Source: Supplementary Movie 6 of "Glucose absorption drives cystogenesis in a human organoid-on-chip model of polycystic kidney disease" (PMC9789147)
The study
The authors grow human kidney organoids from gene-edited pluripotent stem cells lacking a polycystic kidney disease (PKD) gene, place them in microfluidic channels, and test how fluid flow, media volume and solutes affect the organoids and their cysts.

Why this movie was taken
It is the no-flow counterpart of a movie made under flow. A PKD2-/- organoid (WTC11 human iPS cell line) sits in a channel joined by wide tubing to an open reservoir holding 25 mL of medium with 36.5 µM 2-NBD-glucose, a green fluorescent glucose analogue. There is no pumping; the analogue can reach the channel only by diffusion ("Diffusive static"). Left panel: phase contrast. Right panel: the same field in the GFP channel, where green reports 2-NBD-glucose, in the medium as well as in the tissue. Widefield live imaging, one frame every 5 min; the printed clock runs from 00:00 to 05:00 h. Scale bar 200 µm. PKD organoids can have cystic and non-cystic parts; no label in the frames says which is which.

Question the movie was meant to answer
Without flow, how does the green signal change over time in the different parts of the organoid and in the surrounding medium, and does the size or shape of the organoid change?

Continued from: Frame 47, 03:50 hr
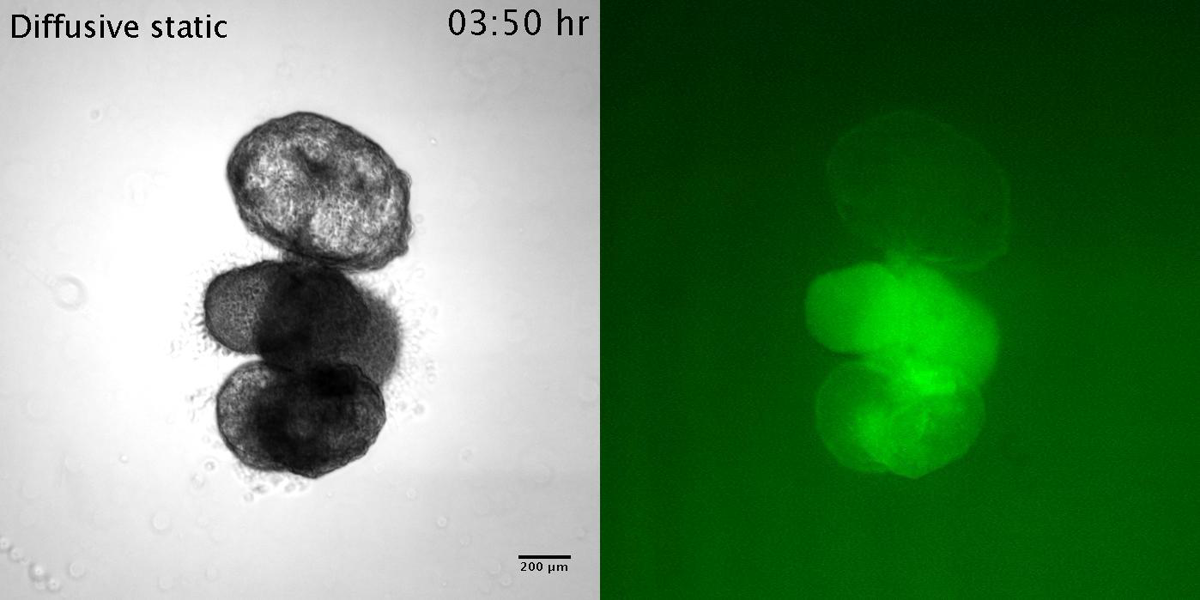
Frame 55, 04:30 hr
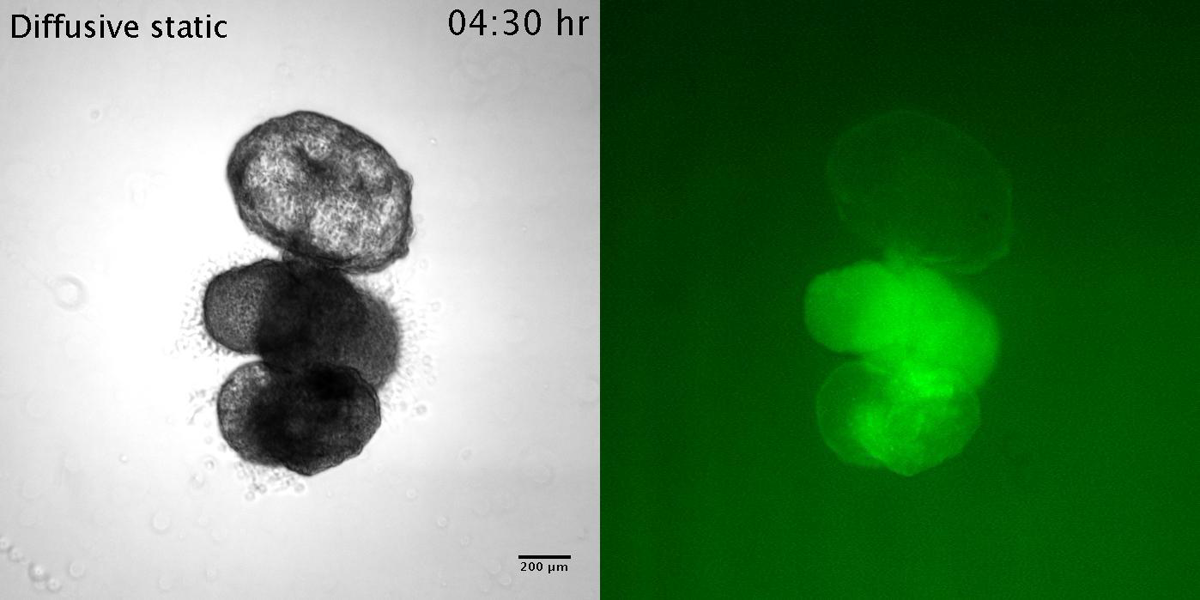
The lower lobe stops creeping outward and partly draws back, so it is not swelling steadily. Its edge on the side away from the pale side lobe retracts by about 20 µm, mostly after 04:05, and the lobe looks darker in phase contrast, while the margin of its translucent pocket hardly moves. Some lumen fluid may have leaked out or been absorbed, or the epithelium may have contracted, but a slight roll of the lobe would look the same. This weakens my earlier leaning toward slow expansion of that lobe.

The upper cyst does not follow: its outline enlarges by nearly another 2%, at about the pace of the two previous intervals. Gradual fluid gain by this cyst is therefore plausible, although flattening or tilting could also enlarge its outline.

2-NBD-glucose handling barely changes. The middle tissue, side lobe and lower-lobe core keep their load while the bath stays level, consistent with trapping at a near-plateau. Thin rims around the upper cyst and the lower lobe's translucent pocket remain traceable over weaker interiors. The upper cyst's interior still exceeds the medium by about a quarter, so loaded walls seen face-on or some tracer in the lumen are both possible.

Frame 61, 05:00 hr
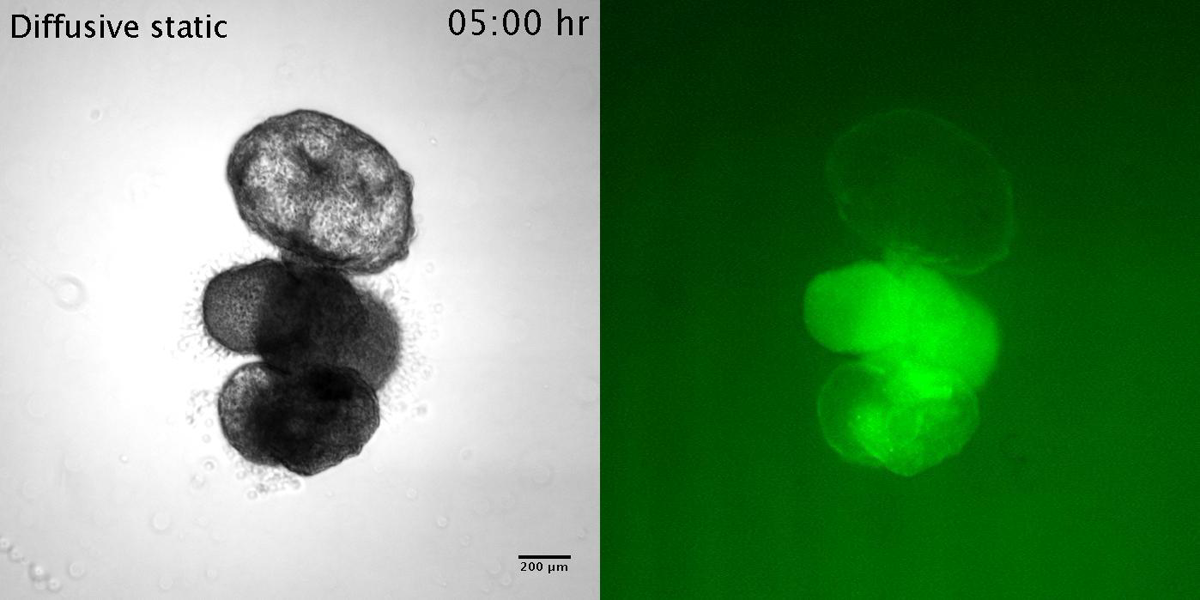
The organoid's dense tissue gains 2-NBD-glucose signal again after its plateau. The medium brightens by about a tenth over these 30 minutes, in the same proportion across the field, so a little more tracer is probably arriving. The dense middle tissue, side lobe and lower-lobe core rise by about a tenth too, and by more in absolute terms than the fluid over them. Renewed uptake with slow loss fits this. Slightly brighter illumination would also raise everything together, but the upper cyst's interior hardly brightens, which speaks against that as the whole cause.

Bright granules in the lower-lobe core and the rims of the thin-walled parts look crisper. A slight focus change could contribute, so crispness alone need not mean new loading. The upper cyst shows a clear wall around an interior only a little above the medium.

The lower lobe's retraction slows to a further 10 µm or so. The upper cyst's outline grows by about another 1%, which brings its gain since about 02:10 to roughly 7%. So after about four hours of exposure one cyst has expanded slowly and modestly. Net fluid gain is a reasonable cause, but the outline alone cannot show it, nor whether absorbed glucose drives it.

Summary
This PKD2-/- organoid combines dense epithelium with thin-walled, probably cystic lobes, and they handle 2-NBD-glucose differently. Tracer arrives late without pumping: the medium is dark at 00:00, brightens from about 00:45 and is clearly bright by 00:55. The lasting brightness toward the lower-lobe side is mostly uneven illumination, since it keeps the same proportion as the bath rises and falls. Dense middle tissue already exceeds the medium at 00:55, while the upper and lower lobes are dark silhouettes. By 01:50 the middle tissue, side lobe and lower lobe outshine the bath. They keep that excess as the bath fades by about 40% from its peak, then gain again as it partly recovers after 04:30. This favours uptake, probably through GLUTs, followed by phosphorylation and trapping, although binding or slow efflux is possible. The upper cyst first excludes tracer, gains a thin bright wall between about 01:40 and 02:30, and ends with an interior slightly above the medium.

Size changes are modest but real in outline. The upper cyst's outline grows by about 3% in the first 40 minutes, stays level until about 02:10, then enlarges steadily by about 7% to 05:00. The lower lobe widens by about 100 µm until 04:05, then draws back, ending some 60 µm wider.

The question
The movie answers the signal question clearly in outline. The medium brightens after about 45 minutes, fades from about 02:20 and partly recovers. Dense tissue accumulates and retains tracer, the side and lower lobes follow after a delay, and the upper cyst gains a weak rim and a slowly rising interior (00:55, 01:50, 03:10, 05:00). Whether tracer enters lumens remains unresolved in widefield.

The size question is answered partly. The upper and lower lobes enlarge slightly, while the middle barely changes. Tilting or spreading could contribute. In the paper's longer diffusive-static movie a PKD2-/- cyst enlarges plainly over eight hours, so slow expansion is plausible here; neither movie shows that glucose uptake drives it.

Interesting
Some widening precedes detectable tracer (00:00 to 00:40). Tracer uptake therefore cannot have started it; absorption of ordinary glucose, secretion, settling or pull from the attached cells, which later thin into clumps, could have. The upper cyst's later growth overlaps its loading with tracer, but timing alone is no proof. Confidence is good for the outline changes, low for their cause. Three-dimensional volume imaging with glucose-free medium, SGLT inhibitors or CFTR inhibitors would test this.

Translucent lobes differ: the side lobe fills brightly by 01:50, whereas the upper cyst shows mainly a rim and a slow interior rise. In the counterpart movie under flow, the largest cyst stays a dark silhouette for nearly four hours, so strong exclusion is possible. Wall thickness, cell identity, transporters or lumen access may differ. Confocal sectioning, segment markers and GLUT/SGLT staining would help, with a non-transported tracer to test leak, because 2-NBD-glucose labelling can be transporter-independent in some cells (PMC7116014).

The bath fades between about 02:20 and 03:50 while dense tissue keeps its excess, suggesting a tracer pulse that spreads along the channel, followed by retention. The later recovery makes bleaching alone a poor explanation. Retention need not be permanent: in the paper's washout movie a PKD2-/- organoid loses about half its excess in roughly two and a half hours and nearly all within a day. Confidence is fairly high for retention over this movie, low for why the bath falls. Excess unlabelled glucose, hexokinase inhibition and an organoid-free channel could separate trapping, binding, bleaching and drift.

